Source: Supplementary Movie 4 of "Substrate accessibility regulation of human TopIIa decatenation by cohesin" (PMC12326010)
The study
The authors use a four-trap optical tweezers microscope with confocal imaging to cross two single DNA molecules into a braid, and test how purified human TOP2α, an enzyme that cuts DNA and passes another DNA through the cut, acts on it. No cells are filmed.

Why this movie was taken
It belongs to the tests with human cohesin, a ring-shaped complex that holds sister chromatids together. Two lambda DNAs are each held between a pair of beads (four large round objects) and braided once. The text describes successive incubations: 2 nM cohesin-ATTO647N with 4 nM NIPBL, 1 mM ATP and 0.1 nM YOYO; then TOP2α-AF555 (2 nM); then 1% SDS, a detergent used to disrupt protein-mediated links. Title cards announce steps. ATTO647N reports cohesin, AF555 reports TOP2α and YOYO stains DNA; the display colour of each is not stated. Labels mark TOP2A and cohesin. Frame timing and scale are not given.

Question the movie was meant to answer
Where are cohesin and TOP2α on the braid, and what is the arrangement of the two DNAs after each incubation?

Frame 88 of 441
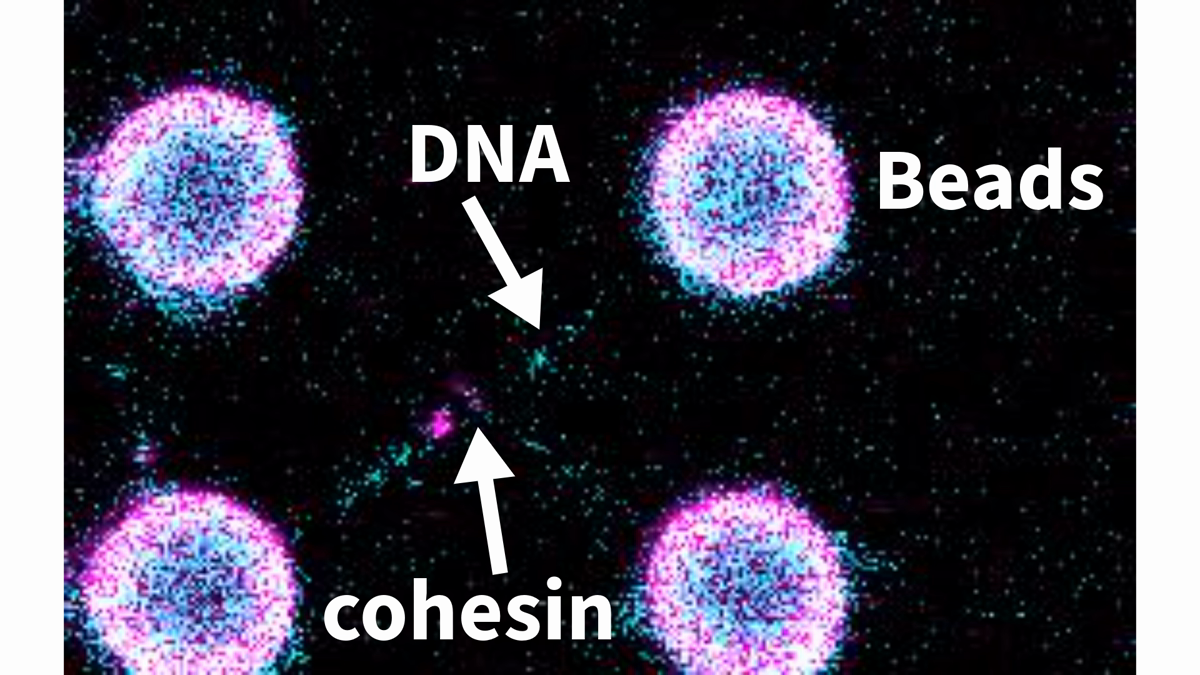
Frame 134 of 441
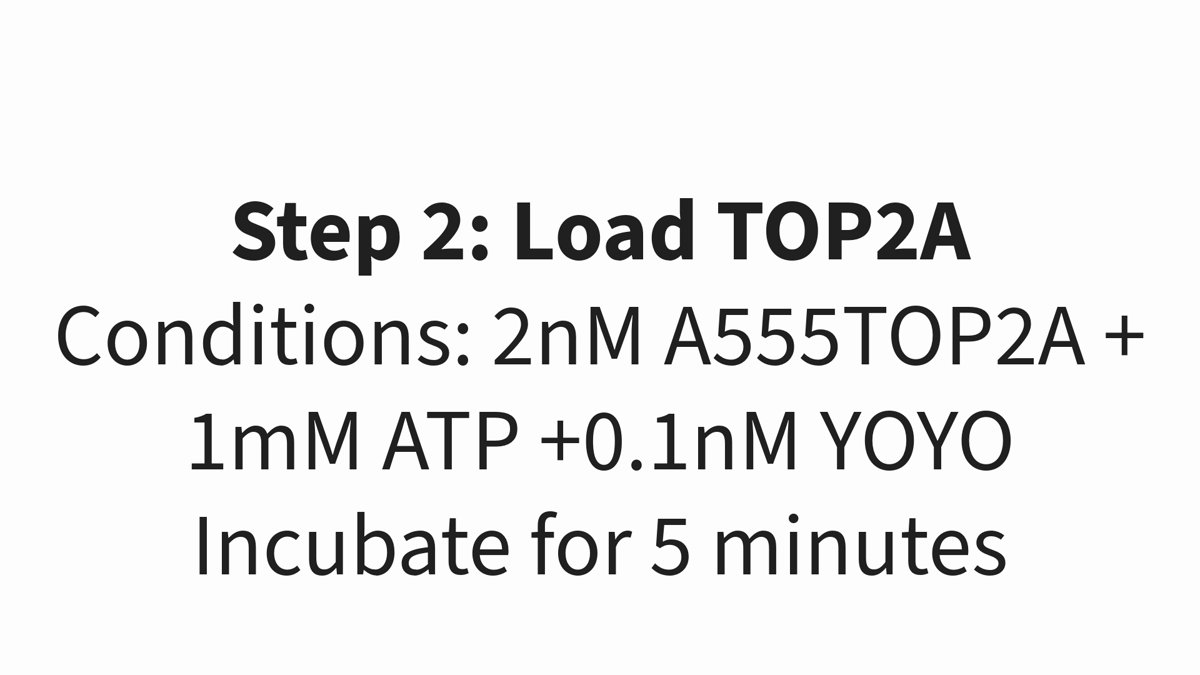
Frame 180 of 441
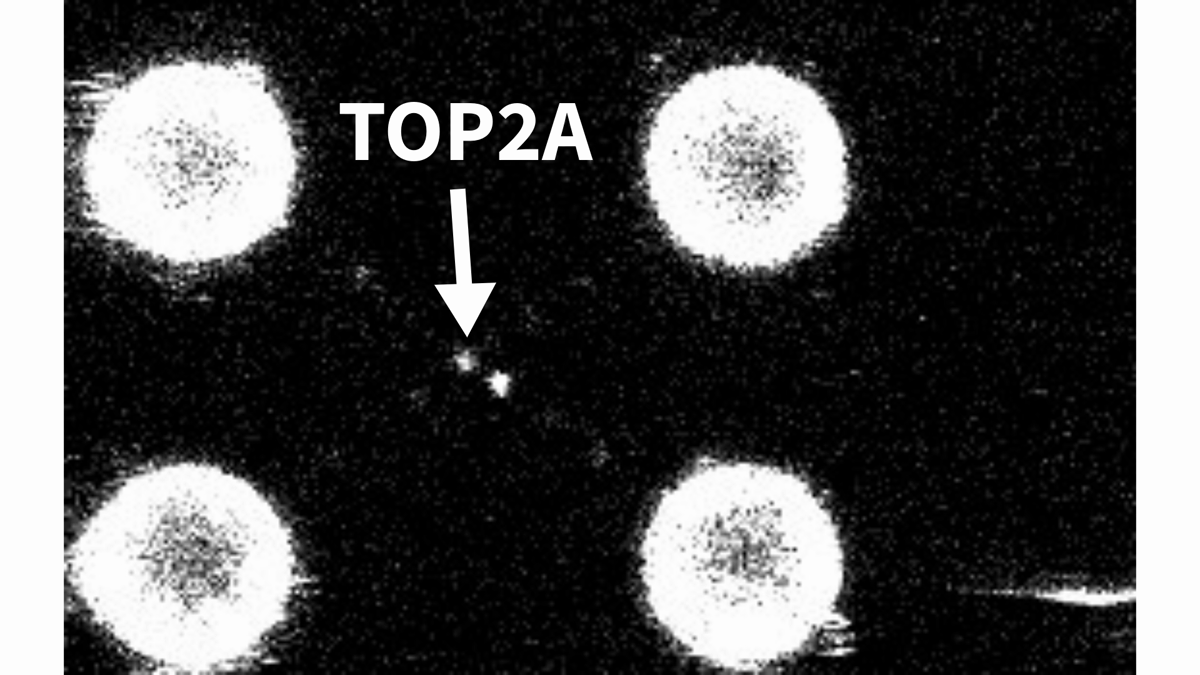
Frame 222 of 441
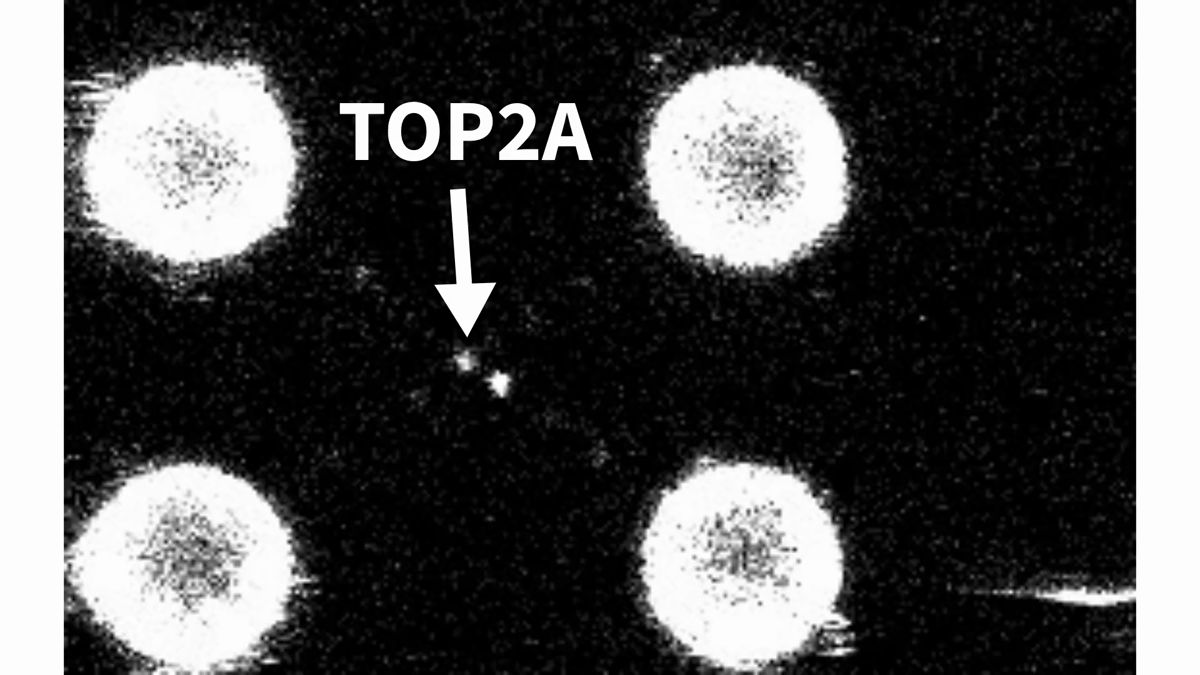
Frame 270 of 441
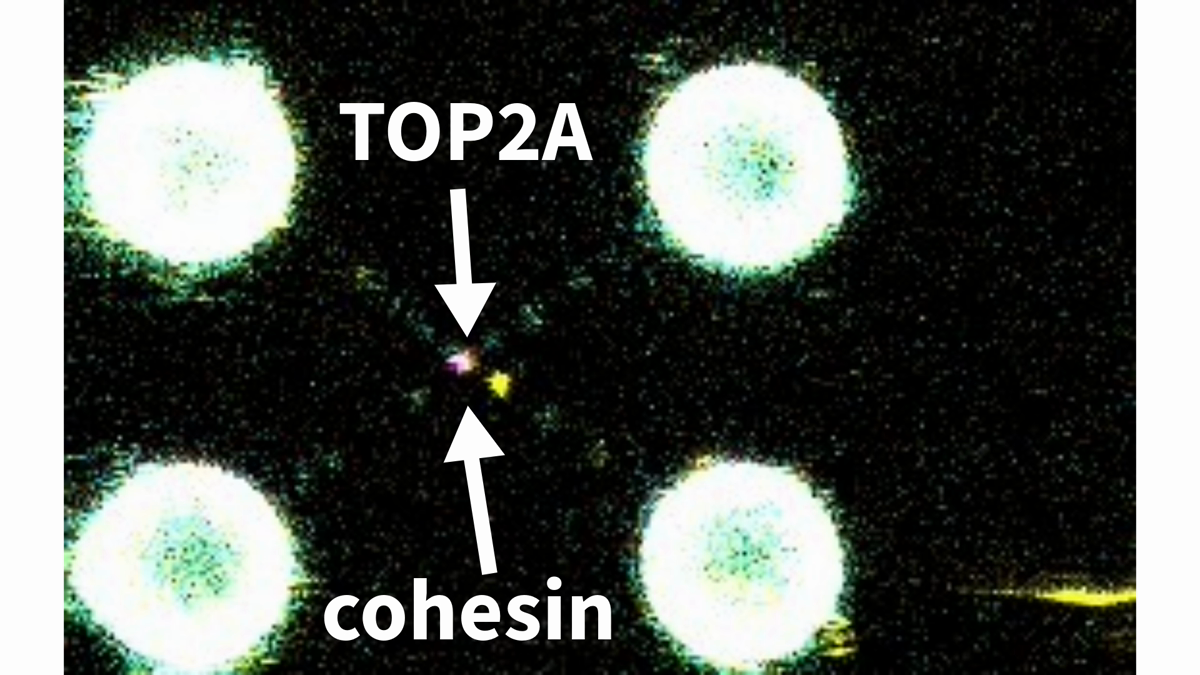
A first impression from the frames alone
The DNA link persists after five minutes with TOP2α and ATP, and after SDS. Seen: the overlay at frame 270 has arms converging on a junction that carries both proteins. As recorded in the earlier summary (these frames are not on the sheets I have now), YOYO-stained arms still meet in an X at frames 360-405 with neither protein focused there, and the card says the DNA was not resolved. Established: one correctly directed strand passage could undo a single full wrap, and SDS should break a protein-only bridge. Inference: a true entanglement remains, so TOP2α at the crossing did not produce net unlinking in the presence of cohesin. Three mechanisms look alike here: blocked passage, links removed and remade because cohesin keeps the duplexes close, or links added. This is probably the authors' intended result; which mechanism applies is the open part.

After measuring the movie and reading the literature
DNA braid survives TOP2α and SDS after cohesin
In the one DNA pair filmed, two DNAs wound once around each other and loaded with cohesin still cross after the untangling enzyme has sat at their crossing and detergent has removed the proteins, which is the result the paper itself reports (0 of 9 opened).

Sister DNAs leave replication wrapped around each other, and TOP2α must unwrap them. The movie asks whether cohesin at a single wrap stops this. It shows one DNA pair, as two snapshots around the SDS step. Two things cannot be tested in it: whether the final X is a braid, since there is no force trace or turn count, and why it survived.

What is seen is as described. Before SDS the fitted crossing lies about 9 pixels from the cohesin spot, and a TOP2α spot lies 3 pixels from cohesin; a brighter TOP2α spot sits about 40 pixels off. After SDS four stained arms still meet, well above neighbouring background, and neither protein is focused there by a measure that finds both beforehand. The beads are also further apart, 649 against 562 pixels.

Controls agree: without cohesin the X opens in 2 of 2 YOYO examples, and a cohesin bridge on unbraided DNA separates in SDS in 1 of 1.

Some measurements go the other way. An unbraided cross looks the same. One diagonal is almost twice as bright, as if each DNA ran corner to corner. A true braid shows that bias too, but weaker. Braids with cohesin did sometimes resolve, 2/17 in sodium and 3/13 or 3/14 in potassium buffer, so the block is partial.

The paper reports the result in full: 14/14 resolved without cohesin, 2/17 with it, 0/9 after SDS, 7/7 bridges dissolved, and Fig. 5g,h prints these images. The finding is the authors' intended result.

The mechanism stays open. The authors infer restricted access; TOP2α at the cohesin spot means the restriction acts after arrival or within the crossing (inference). Earlier yeast work from the same laboratory concluded that proximity, not protection, keeps intertwines, whereas another study argued that cohesin retards decatenation. Reviewer 2 asked for TOP2α on bridged DNA, and no such test was supplied. The 0/9 count holds a hidden unlinked share below 28% (95%, my calculation), which weakens but does not exclude remaking.

One inference the passages I read do not draw is that SDS should release a strand already passed, or turn an open cleavage into a break. Neither is seen in this trial, so stalling before completed passage is favoured, from endpoints only.

A decisive test would add TOP2α to the Movie 3 bridge, then SDS: a surviving link would show catenation. Counting turns after SDS on the braid would separate one wrap from two.

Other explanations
1. Links removed and remade, or added, because cohesin keeps the duplexes close: about 15%. FOR: Sen 2016 found that LacI tetramers tethering sister plasmids significantly reduced loss of intertwines without functional cohesin and concluded proximity, not inhibition of Top2. Reviewer 2 asked for the catenation test on bridged DNA and no such experiment was given. AGAINST: 0/9 opened after SDS, so the 95% upper bound on a bridged-but-unlinked fraction is 28% (my calculation, 1-0.05^(1/9)). Deciding test not run by the authors and cannot be run here.
2. Protein bridge only, DNA already unlinked: about 3%. AGAINST: 7/7 such bridges fall apart in SDS, 0/9 opened here, and no protein spot remains in the 1 trial filmed.
3. Strand passed but still held inside the enzyme: about 3%. AGAINST: denaturation should free it and open the link (inference, not tested).
4. TOP2α inactive in this trial or buffer: about 3%. AGAINST: 14/14 resolved without cohesin in sodium buffer. No check within the trial.
5. X from bead layout and not a braid: about 3%. FOR: an unbraided cross looks the same and the brightness bias pairs opposite arms. AGAINST: the protocol realigns beads to a rectangle, and resolution is judged by force as well as imaging; a true braid also shows some bias.

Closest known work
Nearest: PMC12326010 (the source, opened): same result, same images, same conclusion. Nothing in the observation is left as new.
PMC3240746 (Farcas 2011, passages opened): yeast minichromosomes lose catenation without cohesin; concludes cohesin retards Topo II decatenation. Same idea, in cells and in bulk.
PMC5065527 (Sen 2016, passages opened; Aragón laboratory): a LacI tether substitutes for cohesin; concludes proximity. It supplies the remaking rival, in yeast and not with purified human proteins.
PMC6881171 (passages opened): cohesin bridges between DNAs in tweezers, some resisting over 80 pN. Explains the SDS step; no TOP2.
PMC9674351 (abstract only): topo II condensates switch to catenation. PMC3322154 (abstract only): human TOP2α unlinking multi-turn braids without cohesin.
Left over: only an inference (passed strand or trapped break disfavoured by SDS survival) and a 28% bound, neither a new observation.

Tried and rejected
Arm brightness as a sign of which DNA is which: not decisive. Movie 4 after SDS shows 1.8-2.0; a true braid shows 1.27-1.54 in 3 scans, so the direction is matched but not the size. Arm straightness as a test of linkage: rejected, since a symmetric braid and a simple cross look alike. Pixels to DNA extension: not done, scale not given in the movie. First batch arm measurement returned nothing; rerun unreliable on dim scans; the pre-SDS fit was redone with labels and spots masked. Residual protein at the crossing after SDS: not found; the same measure detects the spots before SDS.

